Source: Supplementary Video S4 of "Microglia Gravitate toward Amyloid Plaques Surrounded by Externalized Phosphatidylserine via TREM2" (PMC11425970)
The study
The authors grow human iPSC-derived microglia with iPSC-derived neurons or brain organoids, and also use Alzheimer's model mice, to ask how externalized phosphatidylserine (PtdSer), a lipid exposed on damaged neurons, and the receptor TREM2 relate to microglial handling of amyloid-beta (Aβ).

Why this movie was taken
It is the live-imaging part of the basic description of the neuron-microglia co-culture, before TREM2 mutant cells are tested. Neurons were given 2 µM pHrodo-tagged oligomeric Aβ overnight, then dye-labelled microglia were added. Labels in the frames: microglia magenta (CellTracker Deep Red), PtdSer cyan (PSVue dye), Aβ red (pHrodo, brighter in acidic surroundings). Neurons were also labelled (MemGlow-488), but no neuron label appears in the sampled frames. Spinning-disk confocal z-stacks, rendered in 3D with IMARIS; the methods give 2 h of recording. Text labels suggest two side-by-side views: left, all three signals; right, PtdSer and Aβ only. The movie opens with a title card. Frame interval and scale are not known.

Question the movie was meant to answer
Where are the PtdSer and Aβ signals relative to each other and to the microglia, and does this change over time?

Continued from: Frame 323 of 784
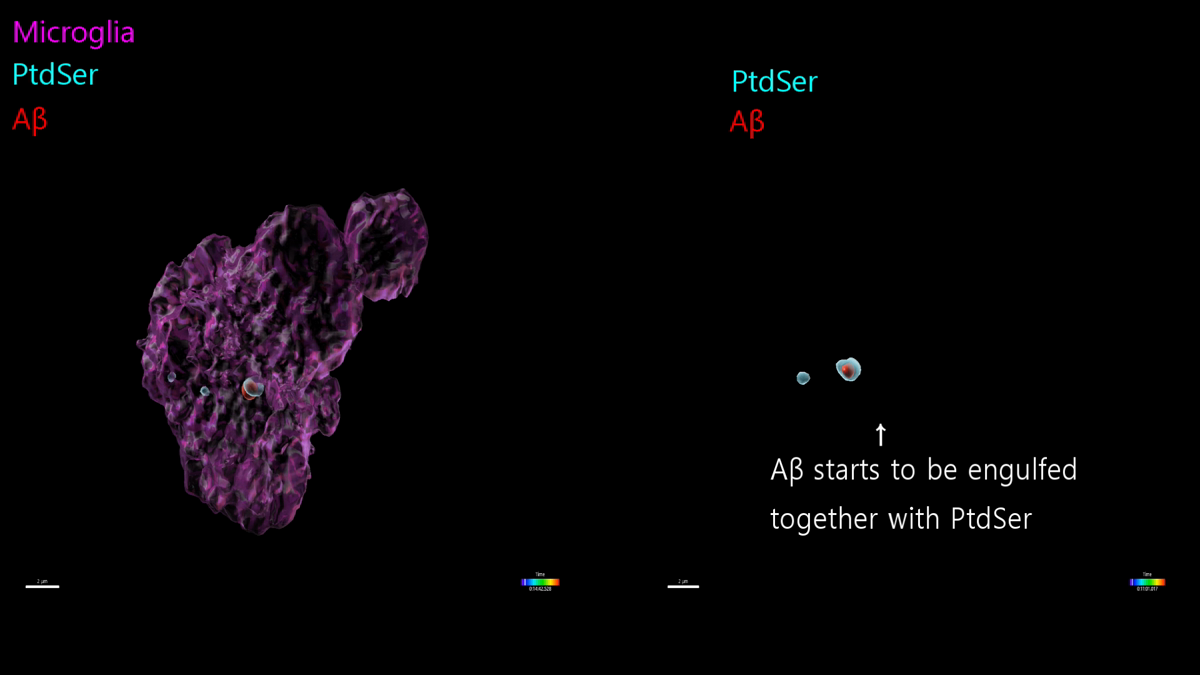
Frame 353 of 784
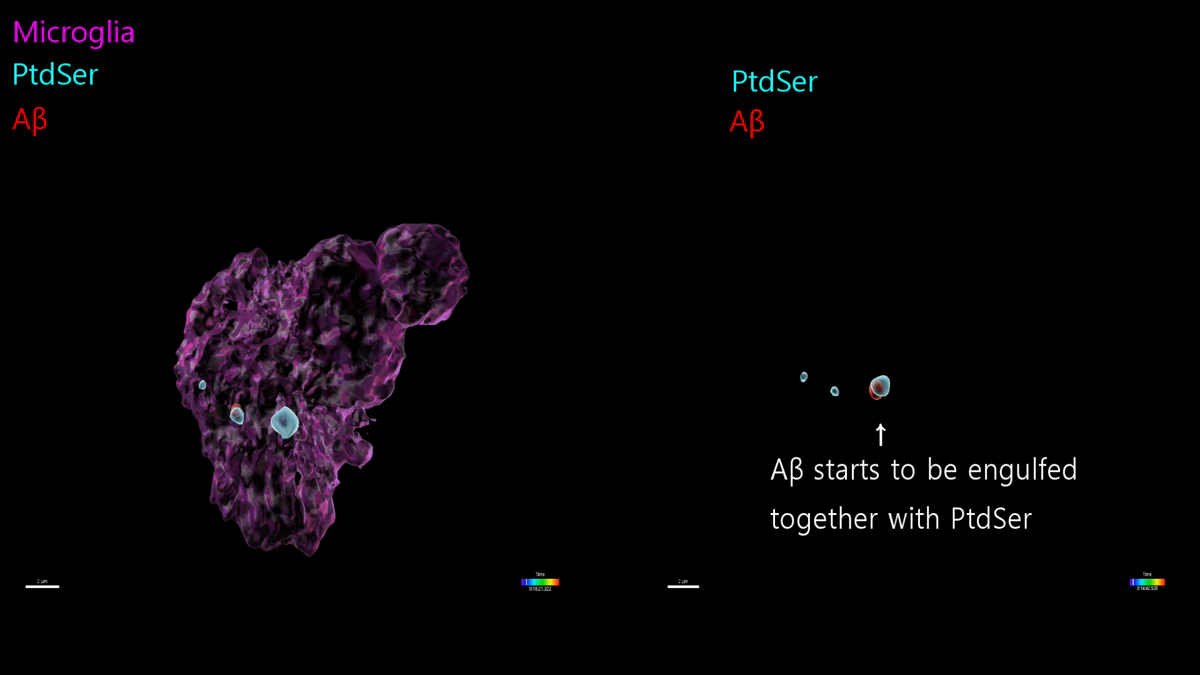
The microglial cell's Aβ-positive compartments are changing over minutes rather than steadily filling. About 3.7 min later by the clock, the larger PtdSer body has lost its visible Aβ patch and become a fuller, compact body, while the smaller PtdSer particle, until now Aβ-negative, carries Aβ inside and at its edge. The two kept their places relative to the cell, so they have probably not swapped positions. A vesicle could have carried Aβ the roughly 3 µm between them, but no transfer is visible. Alternatively, the smaller compartment acidified or fused with an Aβ-loaded endosome while the larger one lost acidity, or Aβ there fell below the rendering threshold or behind PtdSer.

This weakens my earlier reading of steady acidification in the larger body, and the smaller particle's regrowth argues against its progressive lipid breakdown. The third PtdSer particle persists. All three moved broadly with the cell, consistent with internal or attached cargo. The paired view still shows the previous time point.

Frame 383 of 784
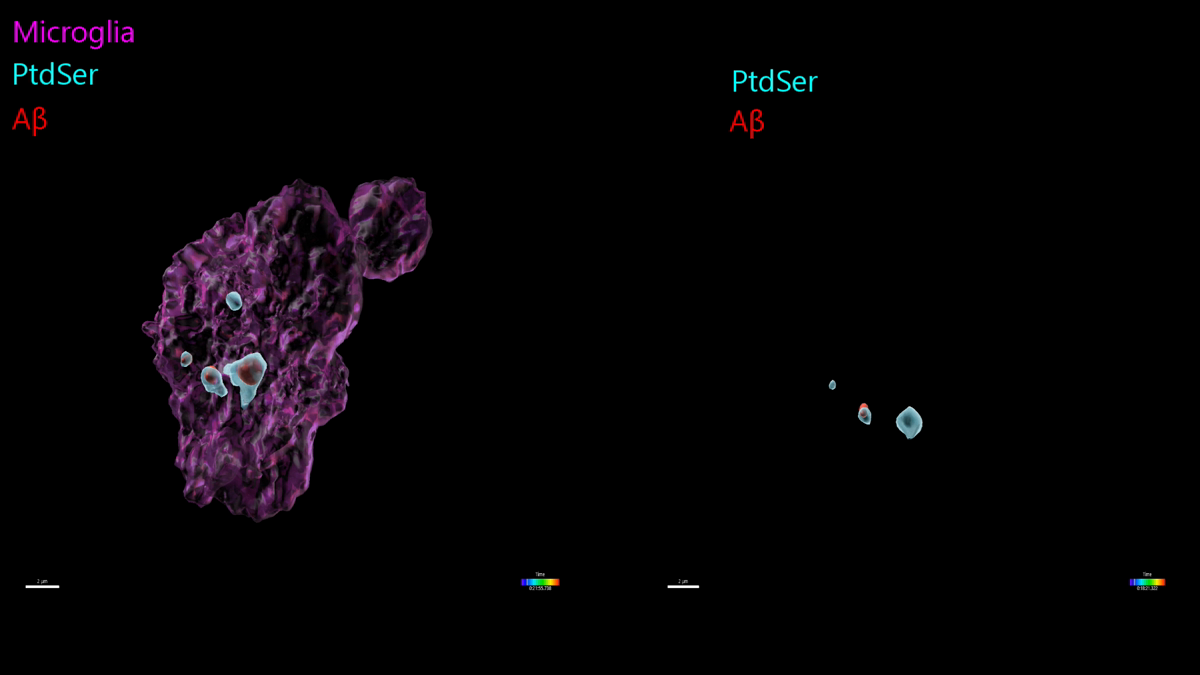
The microglial cell now probably holds several acidic compartments that contain Aβ together with PtdSer-bearing membrane. At the next time point, probably another 3.7 min on, Aβ has reappeared as a core enclosed by the larger PtdSer body, still fills part of the enlarged smaller one, and shows as a speck in the third. Aβ in all three makes the transfer I considered from the larger to the smaller body less likely; its earlier loss was probably a temporary fall in acidity or detection.

The larger body has grown lobes, one reaching toward the smaller body, and the gap between them has narrowed. This could be phagosomes tubulating or about to fuse, though no merger is visible. A fourth, Aβ-negative PtdSer particle appears well inside the outline without a visible path from the cell edge, so it may have entered from above or below, or just become detectable. Because both signals rose in several places at once, a threshold effect could contribute.

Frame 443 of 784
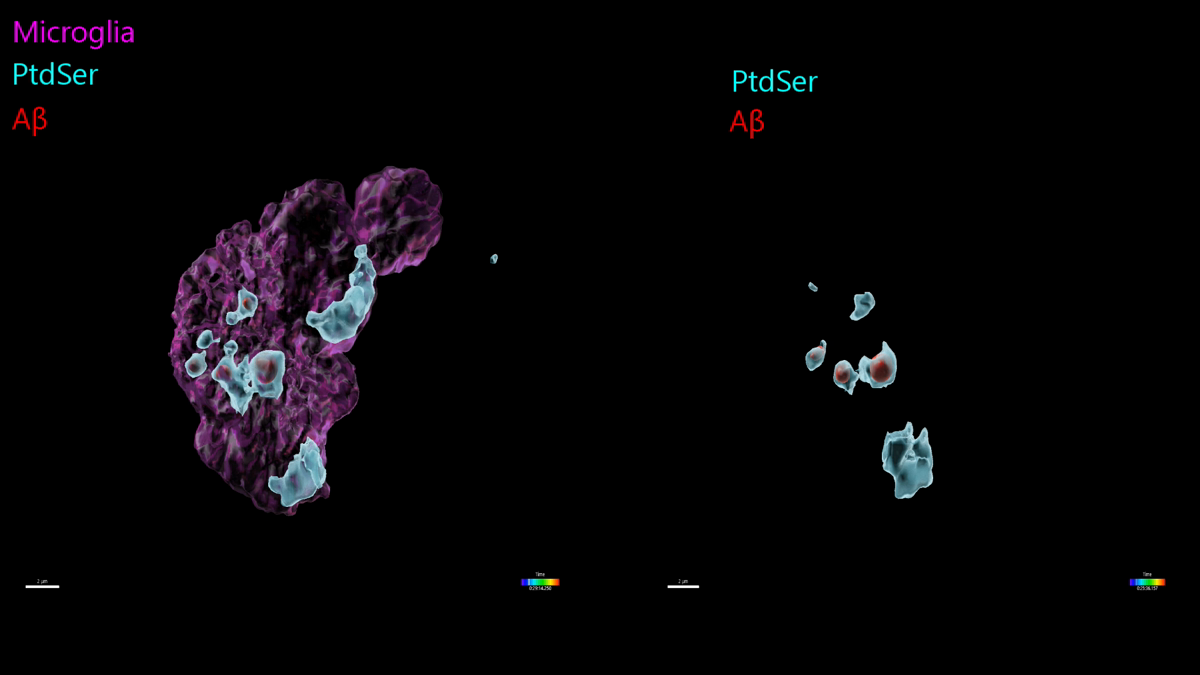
The microglial cell now shows two PtdSer populations: compact inner bodies that contain Aβ, and large, Aβ-negative sheets at its margin. Over about 7 min by the clock, a broad, jagged sheet appeared near the tapered end and reshaped, then another appeared along the flank, reaching the companion lobe. They could be newly bound neuronal membrane not yet in acidic compartments. However, neither was seen approaching, and the flank sheet follows the cell's contour, so the microglial cell may be exposing its own PtdSer.

Inside the outline, the larger body kept its Aβ core, and the fourth PtdSer particle gained Aβ. PtdSer has thus repeatedly become visible before Aβ, which fits delayed acidification or delivery of Aβ by fusion. Thin PtdSer bridges now link the larger and smaller bodies while their Aβ stays separate, suggesting docking or early fusion, though spreading outlines could merge similarly. More PtdSer specks also appeared, one outside the cell, so rising dye signal may contribute.

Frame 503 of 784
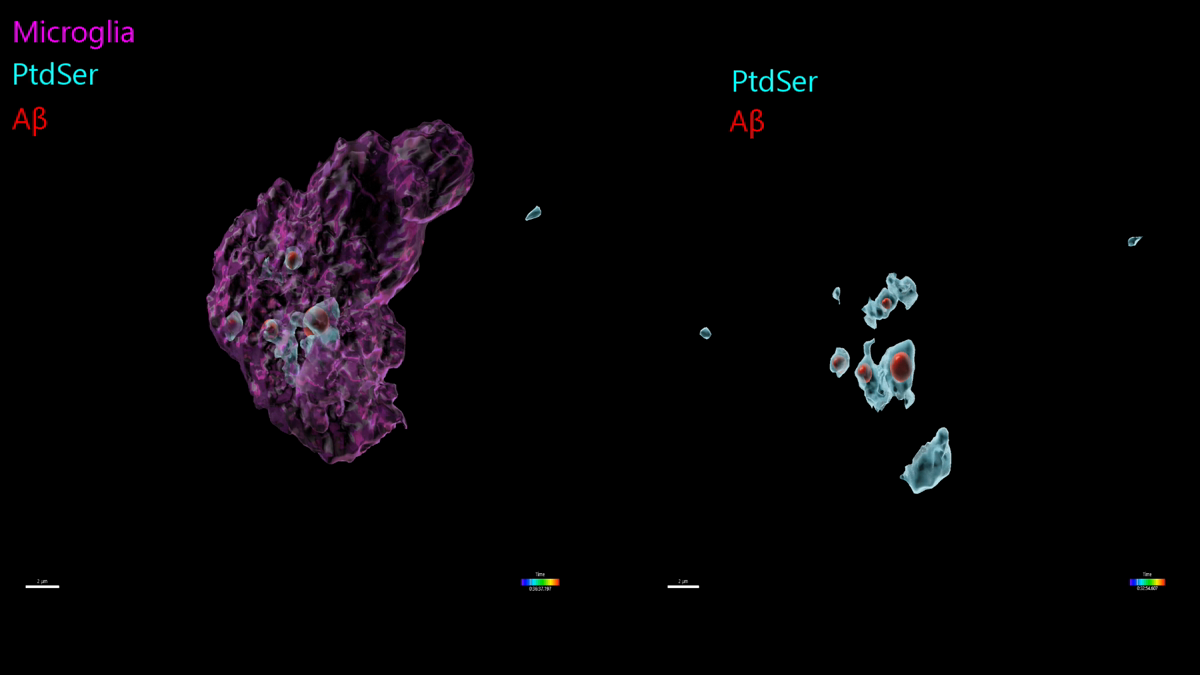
The microglial cell has kept its Aβ-containing compartments while losing both marginal PtdSer sheets over about 7 min by the clock. The flank sheet vanished first; the sheet at the tapered end then looked veiled by the microglial surface, though the paired view shows it undiminished at that time point, and it was gone at the next. This could be engulfment, but neither sheet was seen moving inward or gaining Aβ. Detachment, flippases returning the cell's own PtdSer to the inner leaflet, or falling dye signal could also explain the loss.

By contrast, all four inner bodies still carry Aβ. PtdSer around the body toward the companion lobe spread raggedly and then receded by about half, leaving a compact part around the core and a fainter tail. PtdSer joined the larger and smaller bodies more broadly, while their main Aβ cores stayed apart: close docking or incomplete fusion fits better than full merger. All the PtdSer within the outline became veiled at once, the marginal sheet included, so the veil is a change in how the scene was rendered and is no sign that the cargo moved deeper.

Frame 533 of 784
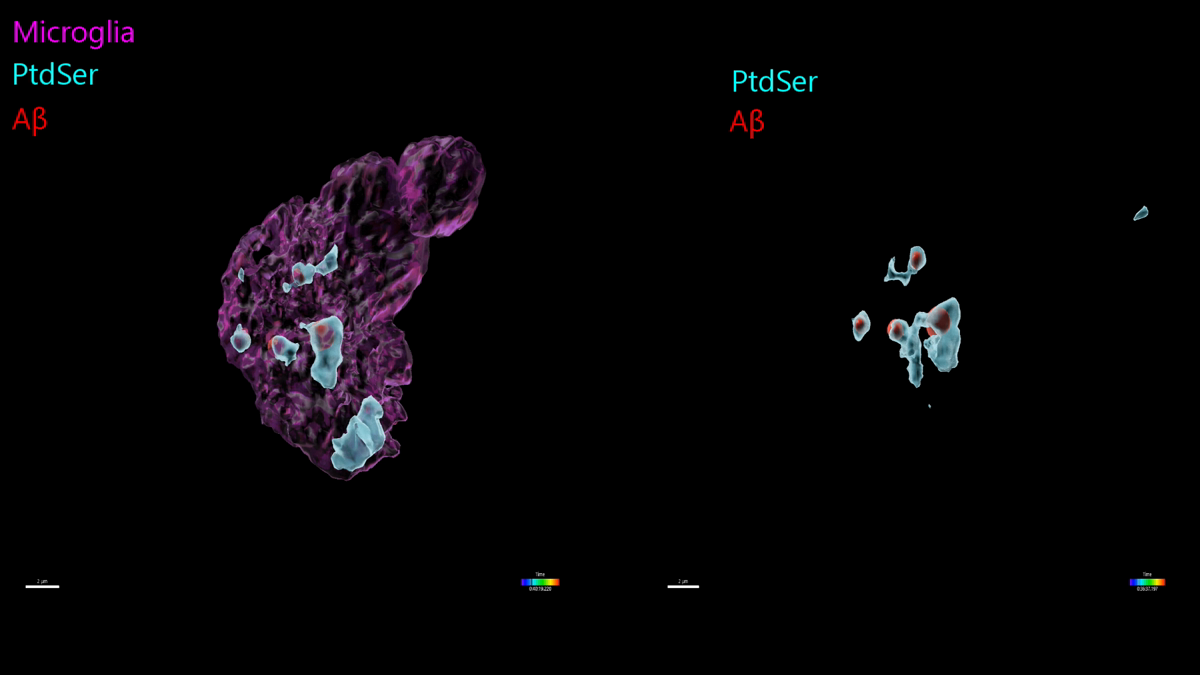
The microglial cell keeps its four Aβ-containing compartments, but the PtdSer around them changes reversibly. At the new time point, another 3.7 min on, a sheet is back at the tapered end with no visible Aβ, within about 1.5 µm of its former place relative to the inner bodies, and the body toward the companion lobe is again elongated and ragged. The paired view, now at the previous time point, confirms that the sheet had dropped below detection rather than been hidden by the cell. Its return argues against engulfment and digestion. The same membrane probably fluctuated in PtdSer exposure or detectability, though fresh debris could have bound there. Several PtdSer features changed together, so a threshold or focus effect is possible.

The larger and smaller bodies, still joined by PtdSer at the previous time point, now look separate, each with Aβ. This fits transient docking better than progressing fusion. The larger body's Aβ core keeps roughly its previous extent, about 1 µm² in projection, beneath PtdSer that now extends toward the tapered end, so its Aβ outlasts the contact.

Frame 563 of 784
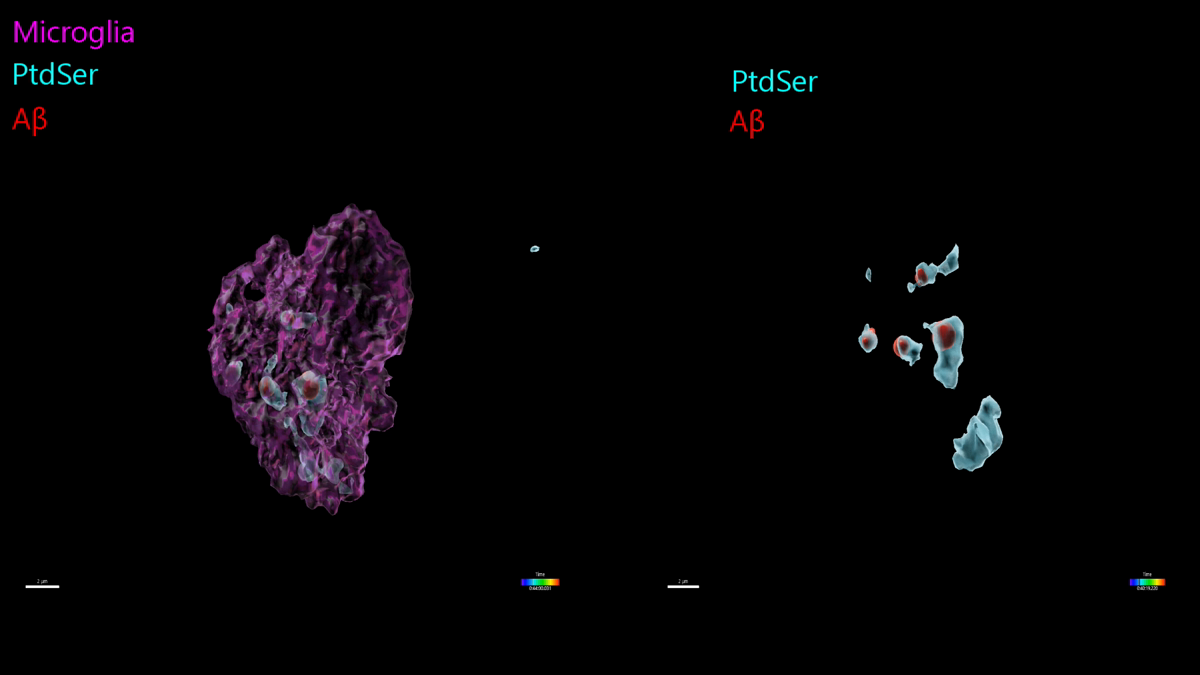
The microglial cell carries its Aβ-containing compartments with it as it shifts. The Aβ cores moved about 2.4–3.6 µm toward the tapered end in one step of 3.7 min, again consistent with internal or attached cargo. A PtdSer speck outside the cell lies about 2 µm farther the same way than it did two time points earlier, so drift probably explains much of the movement.

The companion lobe is missing at this time point, and the cell ends instead in a broad, pointed shoulder beside a notch. Retraction of the lobe should have enlarged the main body, but the whole outline instead lost more area than the lobe occupied. Loss of a separate fragment, or failure to detect it at this time point, fits better.

Aβ remains as cores in the larger and smaller bodies. PtdSer around the larger core has pale pieces trailing toward the tapered end, perhaps from membrane fission. The sheet there is smaller and broken up, still without visible Aβ. All the PtdSer looks veiled again, so this does not establish engulfment.

The paired view, now at the previous time point, confirms that the larger and smaller bodies had separated, each with a substantial Aβ core.

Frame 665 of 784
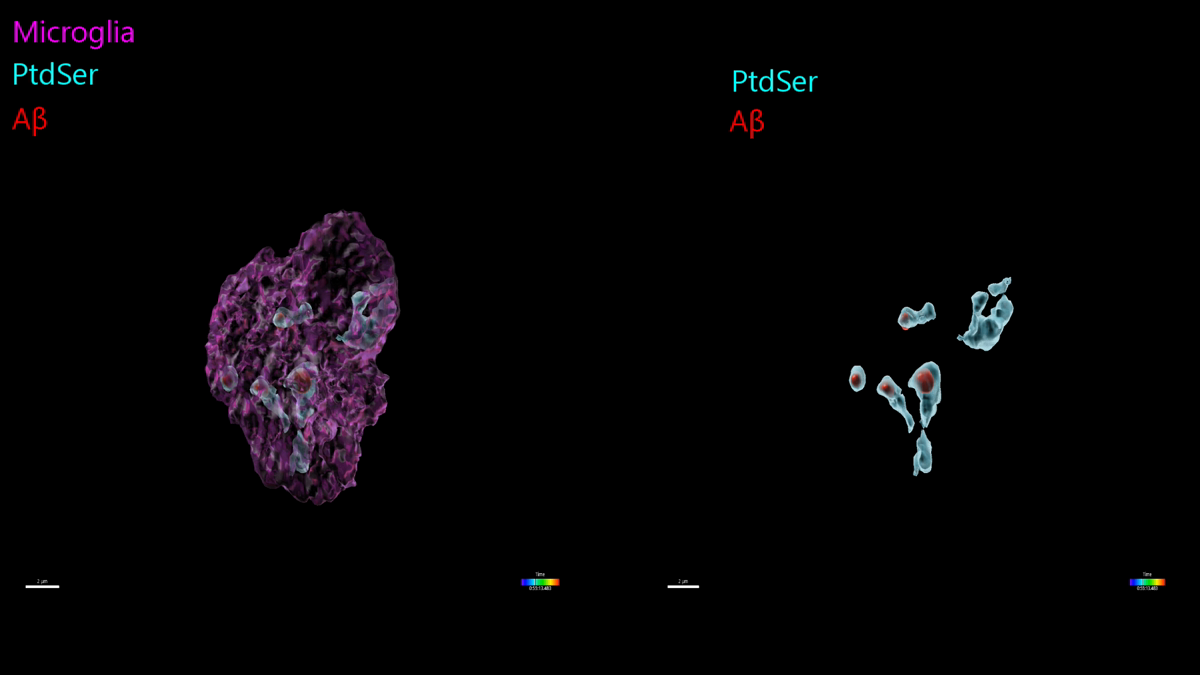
The microglial cell holds Aβ as four separate, durable cores, probably in acidic compartments, while the PtdSer-bearing membrane around them keeps reshaping. Over three new time points every core persisted. PtdSer around the larger and smaller bodies was drawn into Aβ-free tails toward the tapered end; the larger body's tail withdrew, then extended again. In other phagocytes, maturing phagolysosomes are pulled into tubules and divide as their membrane is recycled (PMC12273632), which would fit, but shifting focus could also lengthen outlines. The tails now converge, and the larger body's nearly touches an Aβ-negative PtdSer piece; the cores have not merged.

Marginal PtdSer still comes and goes without visible Aβ: the tapered-end sheet dwindled to a particle, returned, then gave way to that piece. A sheet also appeared beneath the shoulder, within about 1 µm, relative to the inner bodies, of where the flank sheet lay some 26 min earlier. Recurrence at the same site suggests a persistent patch of membrane whose PtdSer exposure or detection fluctuates, rather than unrelated debris arriving. None was seen entering from outside.

The companion lobe returned to its former place for two time points and disappeared again without the main body growing. Intermittent detection of a lasting lobe or attached fragment is the likeliest reading.

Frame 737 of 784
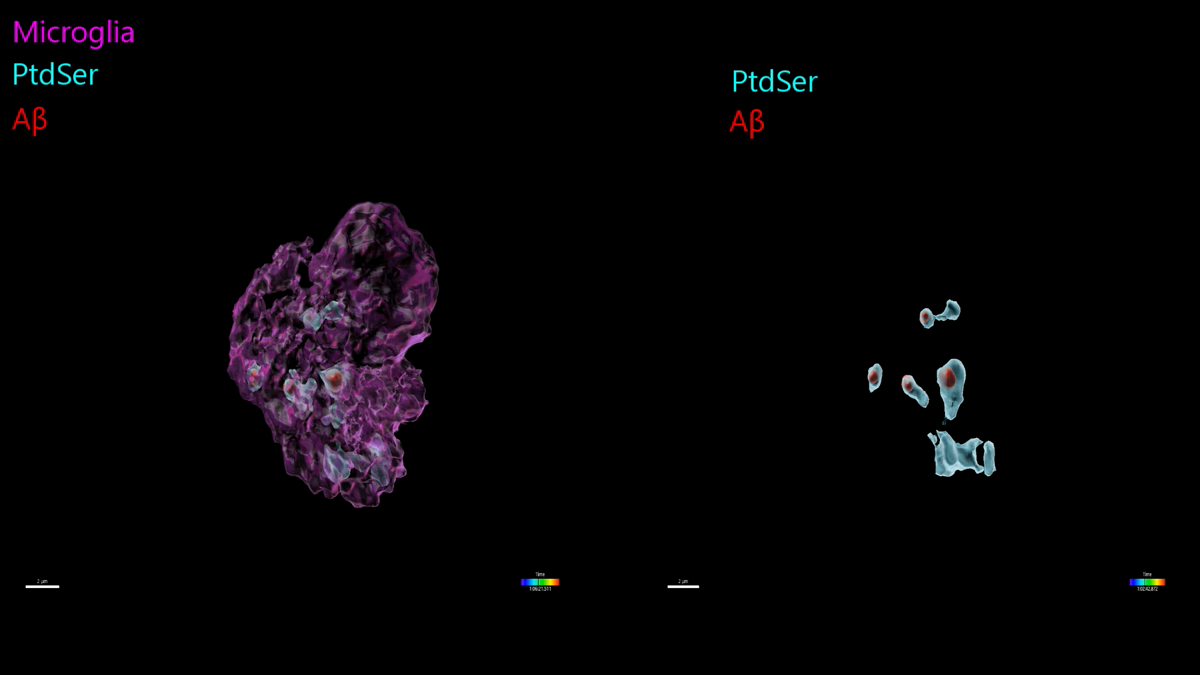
The microglial cell keeps three Aβ cores clearly visible in separate compartments, while the fourth, toward the shoulder, fades at the newest time point. Over three new time points, the tails that had converged from the larger and smaller bodies shortened and parted without the cores merging, again favouring transient contact over progressing fusion. One time point earlier, the body toward the shoulder had an Aβ core joined by a thin neck to an Aβ-free PtdSer lobe, as tubulation or fission would produce; now its PtdSer remains but no Aβ is evident. Lost acidity, changed cargo or reduced detection could explain that.

At one time point the microglial surface almost hid the larger body, yet the paired view shows its Aβ core intact. Enclosure would fit, but earlier in the movie all the PtdSer, marginal sheets included, switched together between veiled and unveiled, so veiling says little about depth.

PtdSer beneath the shoulder dwindled and vanished, while the tapered-end piece broadened into a sheet, then looked divided, still without visible Aβ. A microglia-labelled fragment appeared outside the notch for one time point, possibly shed or a thin process. The companion lobe stayed absent. The outline broadened and its cargo shifted with it by roughly 1–2 µm, fitting shape change plus drift or slow movement.

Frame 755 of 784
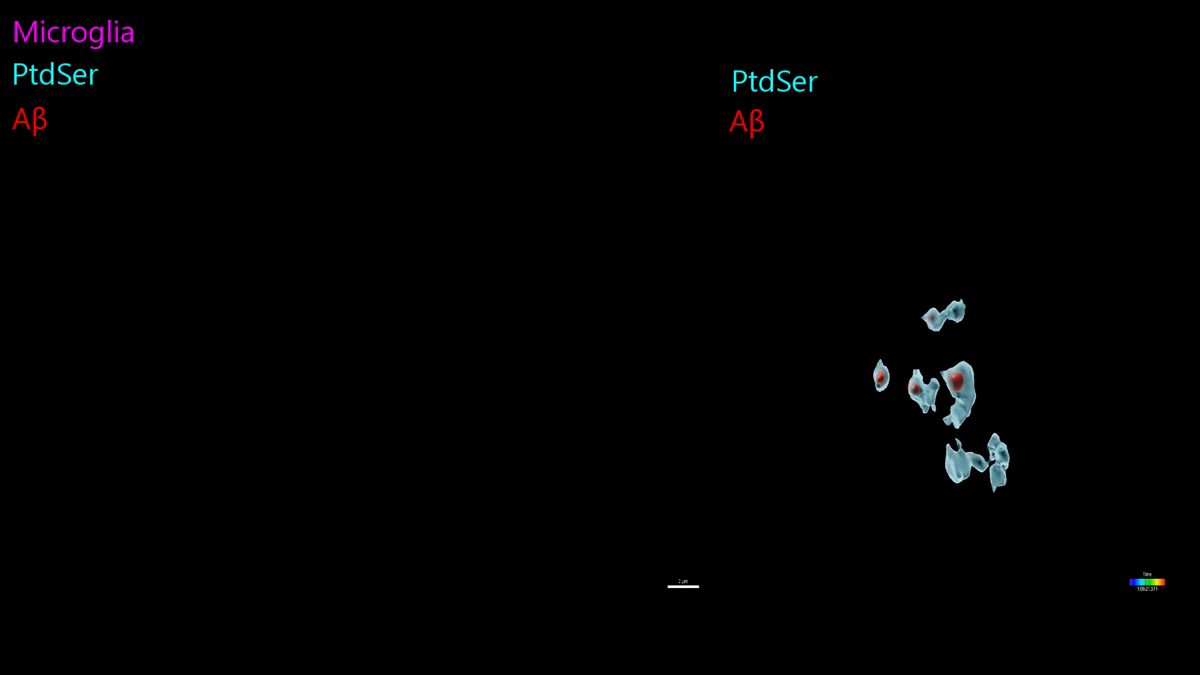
The microglial cell is last seen, at about 66 min, with Aβ held in separate PtdSer-bearing bodies, three with clear cores and a fourth, toward the shoulder, whose Aβ has faded to a faint trace. The three-signal view has simply run out, so the cell's disappearance is not death or departure; the paired view has caught up to the last time point. The clock's time bar is less than half way along, so the recording probably continued beyond this clip, and this is a stopping point rather than an outcome.

Without the microglial surface in the way, Aβ in the shoulder body remains weak, so veiling alone cannot explain the loss. Reduced acidity, changed cargo or detection could. PtdSer around the smaller body has broadened into lobes and nearly meets the larger body, but their cores stay apart. The tapered-end PtdSer is divided and still lacks visible Aβ.

Overall, PtdSer and Aβ coincide in probable microglial phagolysosomes, and Aβ usually became visible after PtdSer. Entry of cargo from outside was never seen, and TREM2's role was not tested here.

